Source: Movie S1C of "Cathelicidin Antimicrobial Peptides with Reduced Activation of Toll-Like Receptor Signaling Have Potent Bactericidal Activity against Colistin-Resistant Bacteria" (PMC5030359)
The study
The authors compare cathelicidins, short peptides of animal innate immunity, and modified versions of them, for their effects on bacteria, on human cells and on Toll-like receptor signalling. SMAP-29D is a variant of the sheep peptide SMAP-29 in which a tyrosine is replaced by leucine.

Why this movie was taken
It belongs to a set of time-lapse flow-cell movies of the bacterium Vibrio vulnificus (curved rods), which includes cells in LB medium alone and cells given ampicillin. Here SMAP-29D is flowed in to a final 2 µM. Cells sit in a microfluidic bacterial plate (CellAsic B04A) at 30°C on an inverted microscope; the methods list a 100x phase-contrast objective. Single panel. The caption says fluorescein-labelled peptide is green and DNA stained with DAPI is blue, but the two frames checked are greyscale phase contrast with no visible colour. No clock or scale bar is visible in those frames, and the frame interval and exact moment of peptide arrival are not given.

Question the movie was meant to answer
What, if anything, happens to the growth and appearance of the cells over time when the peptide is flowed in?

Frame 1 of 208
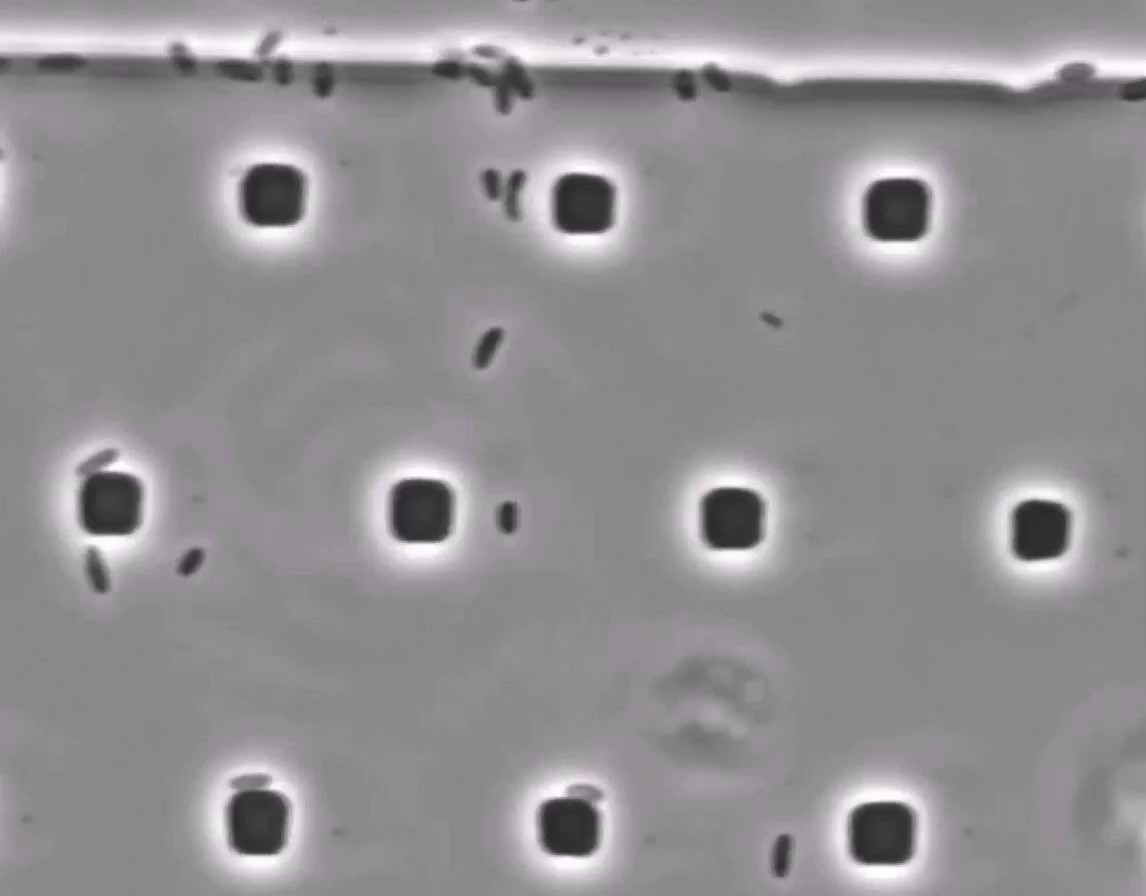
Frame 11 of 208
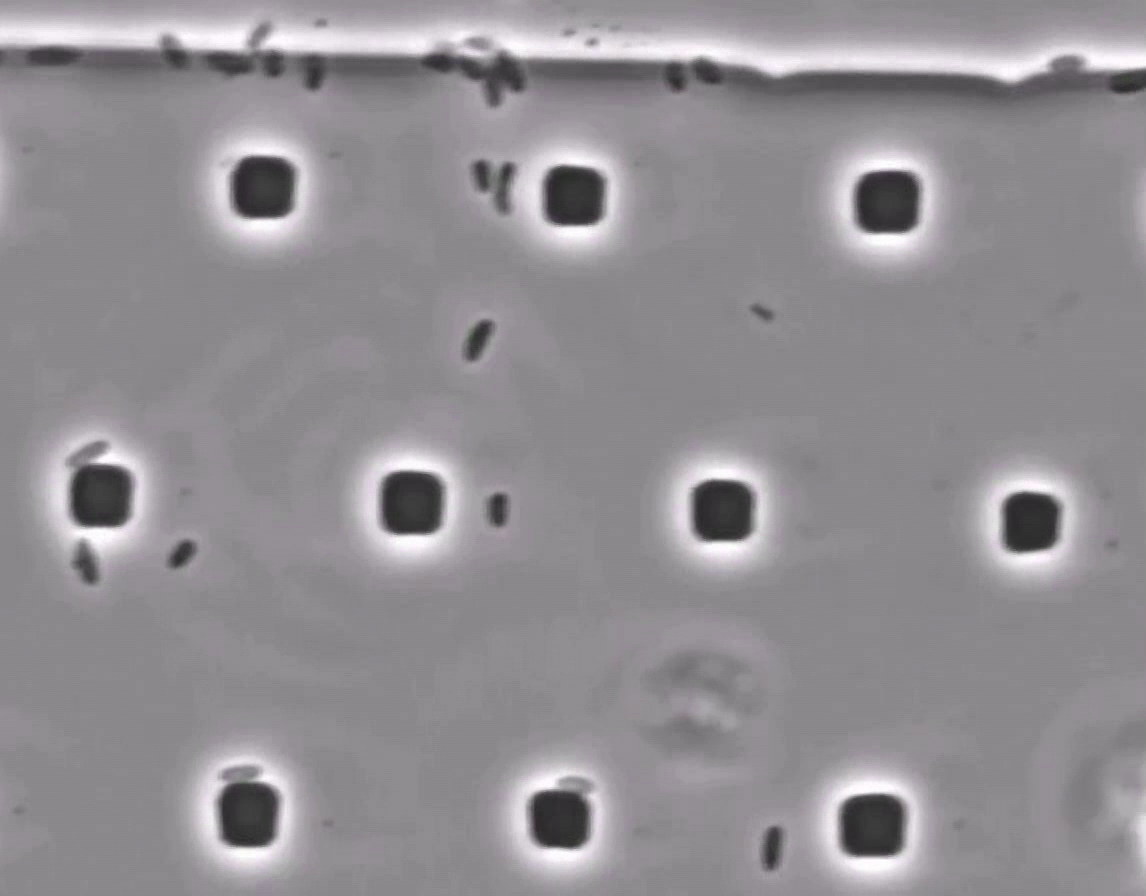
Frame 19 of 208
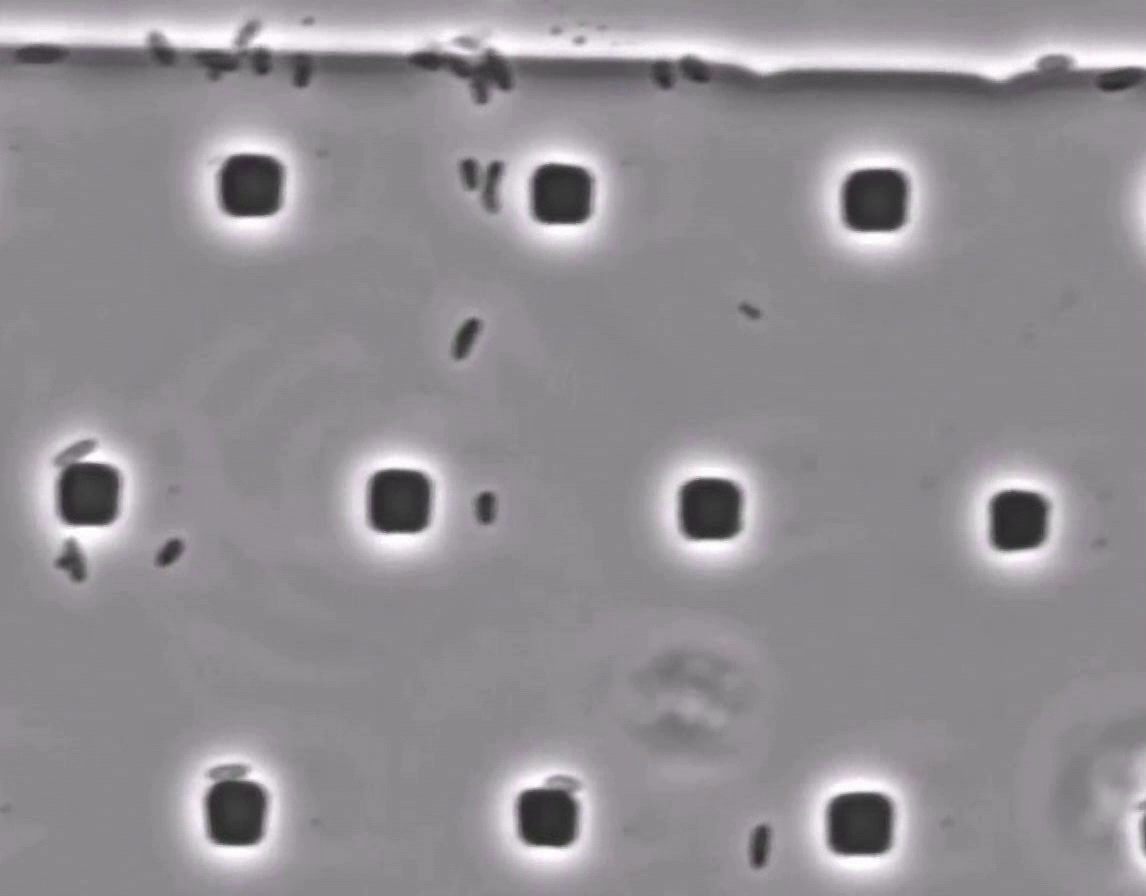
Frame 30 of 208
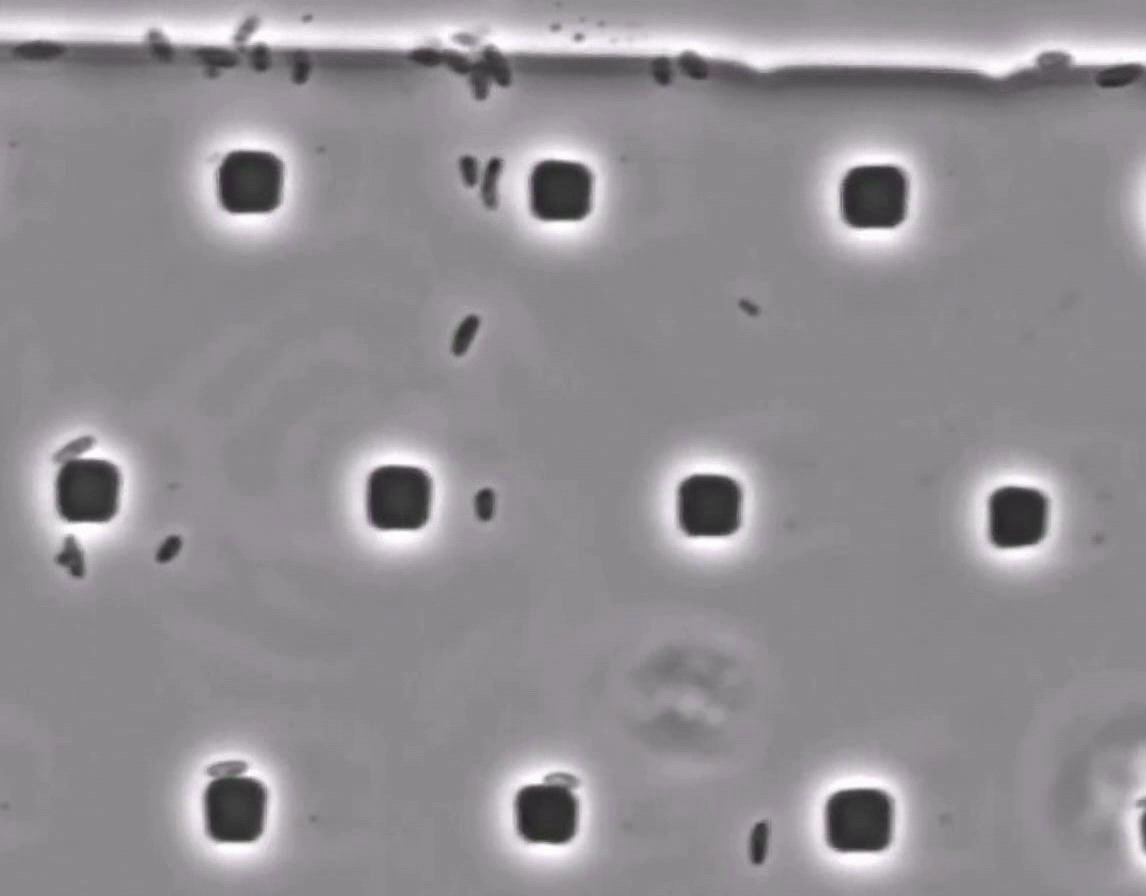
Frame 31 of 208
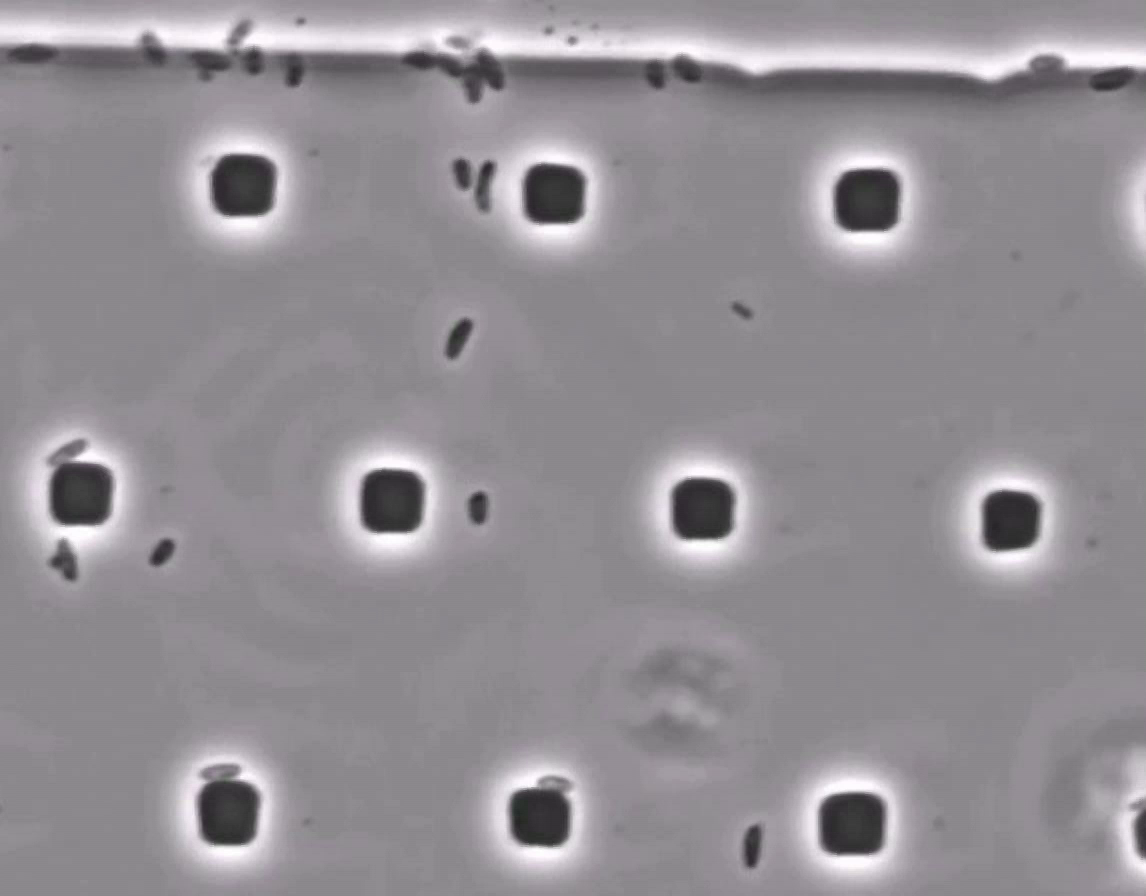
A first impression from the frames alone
Two distant cells put out side lobes starting at the same moment, and both lobes then stop growing. Seen: the rod below the left-hand post is an even spindle up to frame 10, shows a flank bump at frame 11 and has a clear side lobe by frames 17-19. The notes record a knob forming on a chamber-edge rod over the same frames. Both then hold their size. Known: a related cathelicidin makes stable membrane blebs on Vibrio cholerae (PMC6737244). Inference: a shared onset in cells that do not touch suggests a dissolved trigger, so the lobes may mark when SMAP-29D reached an effective level, which phase contrast otherwise does not show. Frames appear to repeat in groups of about three, so 'same frame' means the same exposure, not exact synchrony.

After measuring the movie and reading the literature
Two distant bacteria bulge in the same exposure
With an antimicrobial peptide flowed over Vibrio bacteria, 2 of 22 scored cell sites pushed out a side bulge in the same camera exposure and both bulges soon stopped growing; what triggered them could not be tested from this movie.

Not tested first: what started the bulges. That needs a logged valve switch, labelled peptide in this field and mock flow, and none is available. Cause below is inference.

A sheep-derived antimicrobial peptide is flowed over Vibrio vulnificus. The first reader saw two distant rods grow a side lobe at the same moment and then stop. That is in the pixels. Of 22 cell sites scored, 2 darken by 46-50 grey levels at the step; the other 20 change by 14 or less. The two rods are 512 pixels apart. The movie repeats each exposure for about three frames. Neither lobe exists in the first three exposures; both are part-grown in the fourth, nearly complete in the fifth and at plateau by the sixth or seventh. They enlarge from the flank with a neck, and the rod below the post shortens meanwhile, which a landing particle would not explain.

Was there a common trigger? The mean length of seven rods without lobes turns from a 2-3% rise to a fall at exposure 4, also when the soft first exposure is dropped. Posts turn at exposure 9. This fits a dissolved trigger but is weak. Only five of seven rods break near that time; two break at 9 and 15; several barely lengthen beforehand; one does not clearly shrink; and only three exposures precede the turn. Phase darkness gave no field-wide mark. Because 20 of 22 sites never lobe, a shared signal would not be sufficient by itself. A pressure pulse at the switch cannot be excluded.

In the LB control, cells grow and divide and no lobes were seen. Under ampicillin, bulges start at staggered times and swell further. One labelled peptide-treated cell shows a DNA-positive side lesion. None of these movies can test shared onset under peptide.

The lobes themselves are the source paper's own result: it reports, for this movie, division halting almost at once and bulging within 1 min, and Fig. 4D-F shows such bulges with peptide, DNA and a cytoplasmic marker. A 2019 paper describes blebs, shortening, a delay of under a minute or so and partial population response with a related peptide on V. cholerae.

What is left as new is small: in one field, 2 of 22 sites bulge, both within one exposure, and both bulges stop at a roughly fixed size. Whether bulging has a short window after arrival needs more fields and the missing controls.

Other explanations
1. Particles or small cells landing on both rods (about 5%). For: debris passes, as near frame 142. Against: gradual growth at both sites, a neck, host rod shortening, persistence.
2. Focus or drift revealing existing lobes (about 3%). For: slight post-edge change at that step. Against: 20 of 22 sites change little, and the strongest focus change, exposure 9, makes no lobe.
3. Pressure pulse at the solution switch breaking envelopes (about 7% as sole cause; may also assist peptide). For: the 2019 methods, same device, use a brief 10 psi switch. Against: cells hardly move. No mock-flow movie tests it.
4. Chance coincidence of two independent events. If uniform over 66 exposures, about 1 in 66; if onsets cluster soon after arrival it becomes ordinary. With two events this cannot be resolved (inference).
5. Compression or repeated frames: set the three-frame grouping but cannot make two persistent lobes.

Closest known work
Nearest: PMC5030359 (source, opened): the same bulges in the same movie, within 1 min. Left as new: two cells starting in one exposure, the plateau, and the count of 2 of 22.
PMC6737244 (opened, passages): B22 cathelicidin on V. cholerae, same microfluidic device and also pads. Same: blebs, shortening, only about 35% of cells SYTOX-positive at a sublethal dose. Differs: peptide, species; no shared onset found in the passages read. So partial response of a population is already known.
PMC6338858 (abstract only): LL-37 on E. coli, growth never recovers; no lobes in the abstract.
PMC13420454 (abstract only): abrupt growth arrest by one class of peptides in E. coli; no bulges mentioned.

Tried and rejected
Field-wide loss of phase darkness as an arrival mark: moved with focus, and posts moved too. Third or later lobe: none found. Single-cell breakpoints: 3, 5, 9, 16 by one method, 2.5 to 15 by another, so only the average is used. Area breakpoint: 2.5-4.5 depending on window. Absolute timing from the S1A division time: frame interval may differ. My earlier claim that all nearby cells switch to shrinkage was too wide: 6 of 7 measured unlobed rods end shorter, and rod h barely changes.

